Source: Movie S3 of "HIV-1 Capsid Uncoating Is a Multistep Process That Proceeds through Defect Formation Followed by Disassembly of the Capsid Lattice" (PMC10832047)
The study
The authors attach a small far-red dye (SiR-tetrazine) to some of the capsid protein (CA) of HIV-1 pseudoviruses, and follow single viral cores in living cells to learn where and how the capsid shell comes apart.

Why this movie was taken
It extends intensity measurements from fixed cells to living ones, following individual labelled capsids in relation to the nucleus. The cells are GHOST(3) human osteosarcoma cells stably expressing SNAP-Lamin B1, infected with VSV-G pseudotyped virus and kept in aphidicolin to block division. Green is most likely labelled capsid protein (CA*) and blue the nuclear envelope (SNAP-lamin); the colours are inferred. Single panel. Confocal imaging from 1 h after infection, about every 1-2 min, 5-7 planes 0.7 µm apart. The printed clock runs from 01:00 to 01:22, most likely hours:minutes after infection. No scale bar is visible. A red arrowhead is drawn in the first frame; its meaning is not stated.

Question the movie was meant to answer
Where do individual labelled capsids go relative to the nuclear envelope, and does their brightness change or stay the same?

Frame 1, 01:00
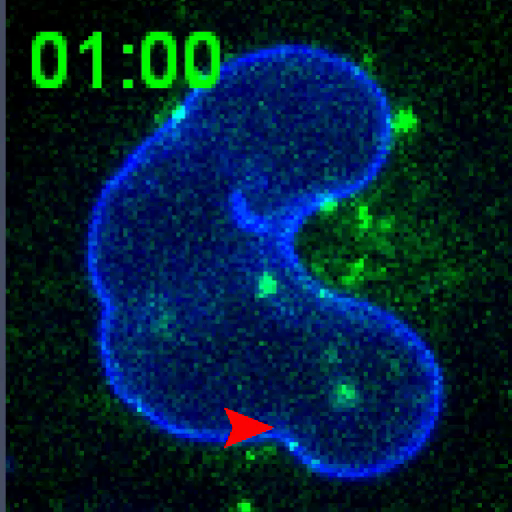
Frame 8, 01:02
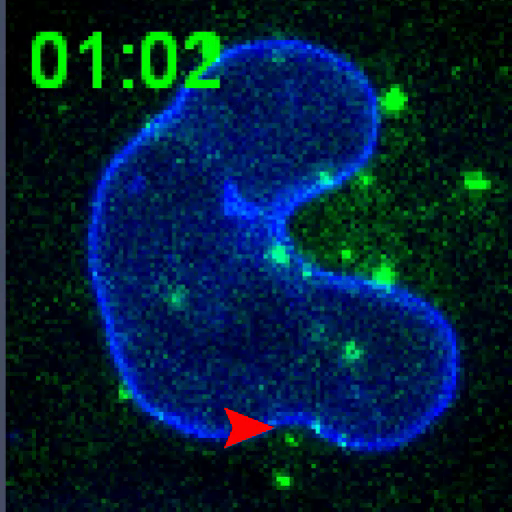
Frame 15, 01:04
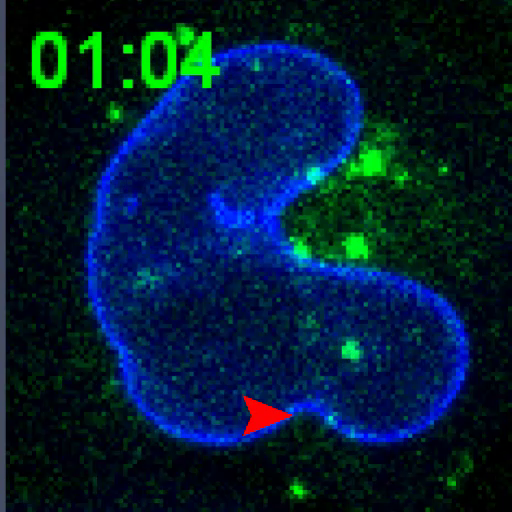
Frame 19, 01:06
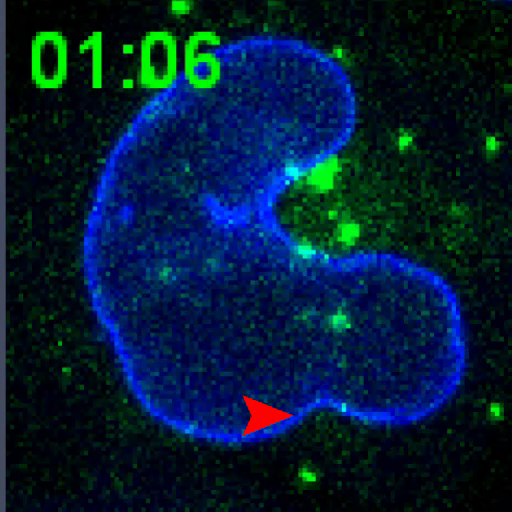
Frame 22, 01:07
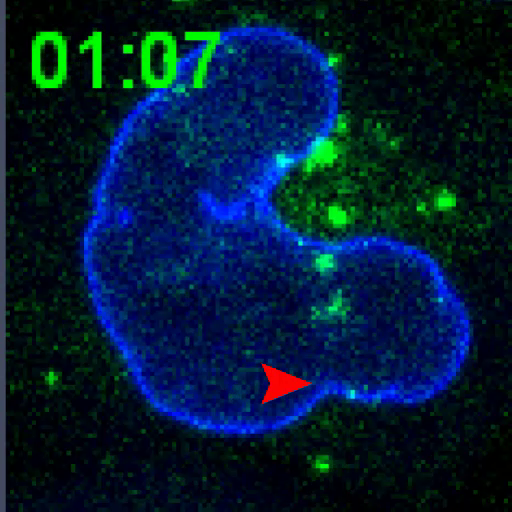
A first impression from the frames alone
One core waits at least ten minutes on the envelope, enters by 01:12, and keeps its labelled CA. Seen: the CA* spot keeps its place on the lamina beside the notch to 01:10. It lies just inside at 01:12, where the authors label import, and stays a compact point inside to 01:15. A similar point at similar depth is seen from 01:19 to 01:22. Its brightness returns to the on-lamina level after each dip. Inference: a core with most of its shell together passed a pore after a long rate-limiting stay, so large CA loss is not required for entry. Weak points: the 01:11 step was not sampled, the core is indistinct at 01:18, and only one core is followed.

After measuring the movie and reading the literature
One HIV capsid docks, enters nucleus, stays bright
In one cell, one labelled HIV capsid rides with a fixed spot on the nuclear envelope for about eleven minutes and then appears inside the nucleus without a large lasting drop in brightness, as the authors already report and plot.

First, what could not be tested. The movie gives one rendered plane per time point, with no z-stack, pore label or genome marker. Passage through a pore and true depth are therefore inferred. All that follows concerns one core in one cell.

HIV must bring its genome into the nucleus, and it matters whether the capsid shell stays together on the way. The first reader saw one core wait on the envelope, then enter with its label intact. The observation holds.

The movie holds 20 images, evenly spaced at 72 s by the printed clock, so no image is missing at 01:11. In 10 of 10 images to 01:10 the spot sits on the lamin ridge. After registration of the moving lobe it stays within 1.4 pixels of its predicted place in 9 of 9 steps. At 01:12 it departs by 4.1 pixels, the largest residual of 19. It is a compact point inside in 9 of 10 later images. An unrelated peak would fall that close with about 1-2% probability.

Two results speak against a clean story. Rim signal near the dock stays raised at 01:12 and 01:13 and falls only from 01:14, although no separate peak is seen there. And a plain local background gives an after/before ratio of 0.74. Because green background doubles on the lamin rim, a matched background is fairer: 0.92 (95% 0.73-1.14). Simulated losses show the limit: 35% would be caught in 97% of cases, 25% in 74%, 15% in 33%. So a large lasting loss is unlikely; a modest one is open.

The interpretation is partly supported. Entry with most labelled CA kept is the best reading, about 80%. 'Rate-limiting' is not shown by one stay whose start was not filmed.

Of 3 other movies opened, Movie S7 shows the sequence by eye, Movie S2 shows a long stay ending in uncoating without entry, and Movie S4 cannot test it.

The source paper makes this claim for eight cores with this movie as the example, and Fig S9E plots ten membrane frames before entry at flat intensity. Its 'relatively quick' wording is in tension with that plot. Long envelope stays were reported in 2017, with a CA drop on entry; a related CA label argued against loss in 2022. Real, but already in the source.

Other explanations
1. A different particle appears inside while the docked one fades or stays briefly (about 8%). For: rim signal 590-605 near the dock at 01:12-01:13. Against: no local peak at the dock, chance of an unrelated peak 0.8-2.2%, matching width and flux.
2. The core is on the envelope above or below the plane (about 8%). For: a large blob crosses the lobe outline and joins the perinuclear cluster, so objects drawn inside the outline need not be nuclear. Against: that blob is broad (sigma 1.5-2.3 px); the core stays narrow (0.65-1.2 px). Needs z-stacks; not testable here.
3. The core slid to the rim spot at (98,96) and the interior point is another particle (about 3%). Against: a weak spot at that offset was there before.
4. Large CA loss at entry, 35% or more (about 3%, overlapping the others). For: plain ratio 0.74. Against: matched ratio 0.92-0.98, and 35% would be detected in 97% of simulations. A loss under 25% is open.
5. Noise or compression (under 1%): z 5.6-14.9 except 01:18.

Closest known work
Nearest: PMC10832047 (source, opened): same core, same conclusion; nothing of substance is left as new except an explicit minimum wait of 10.8 min for this one core.
PMC5578721 (Burdick 2017, passages opened): NE residence 1.5 +/- 1.6 h, no lateral movement of imported complexes on the membrane, long stable association necessary but not sufficient for import. Same: fixed stay before entry. Differs: A3F/IN label, and 2.5-fold lower CA signal in nuclear complexes, which goes against full retention.
PMC9600849 (Schifferdecker 2022, passages opened): SiR click-labelled CA, argues against partial uncoating before entry; differs in CA site and mainly fixed-cell intensities.
PMC13345633 (passages opened): GFP-CA cores docked through 15 min of imaging; a lenacapavir study.
PMC8619967 (review, passages opened): intact core passes the pore.
Burdick 2020 not opened; known only as cited in the source.

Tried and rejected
Missing 01:11 image: rejected, even 72 s spacing. A real 26% drop: not accepted, since the plain annulus ignores rim background, but losses under 25% stay open. Core sliding to the rim spot: a weak neighbour was there before. Core lost at 01:18: fits focus, flux recovers at 01:19. Clean emptying of the dock exactly at 01:12, which I stated earlier: withdrawn, because rim signal stays raised to 01:13. Distances kept in pixels: the Fig S9D scale bar and the Methods pixel size do not appear to agree.

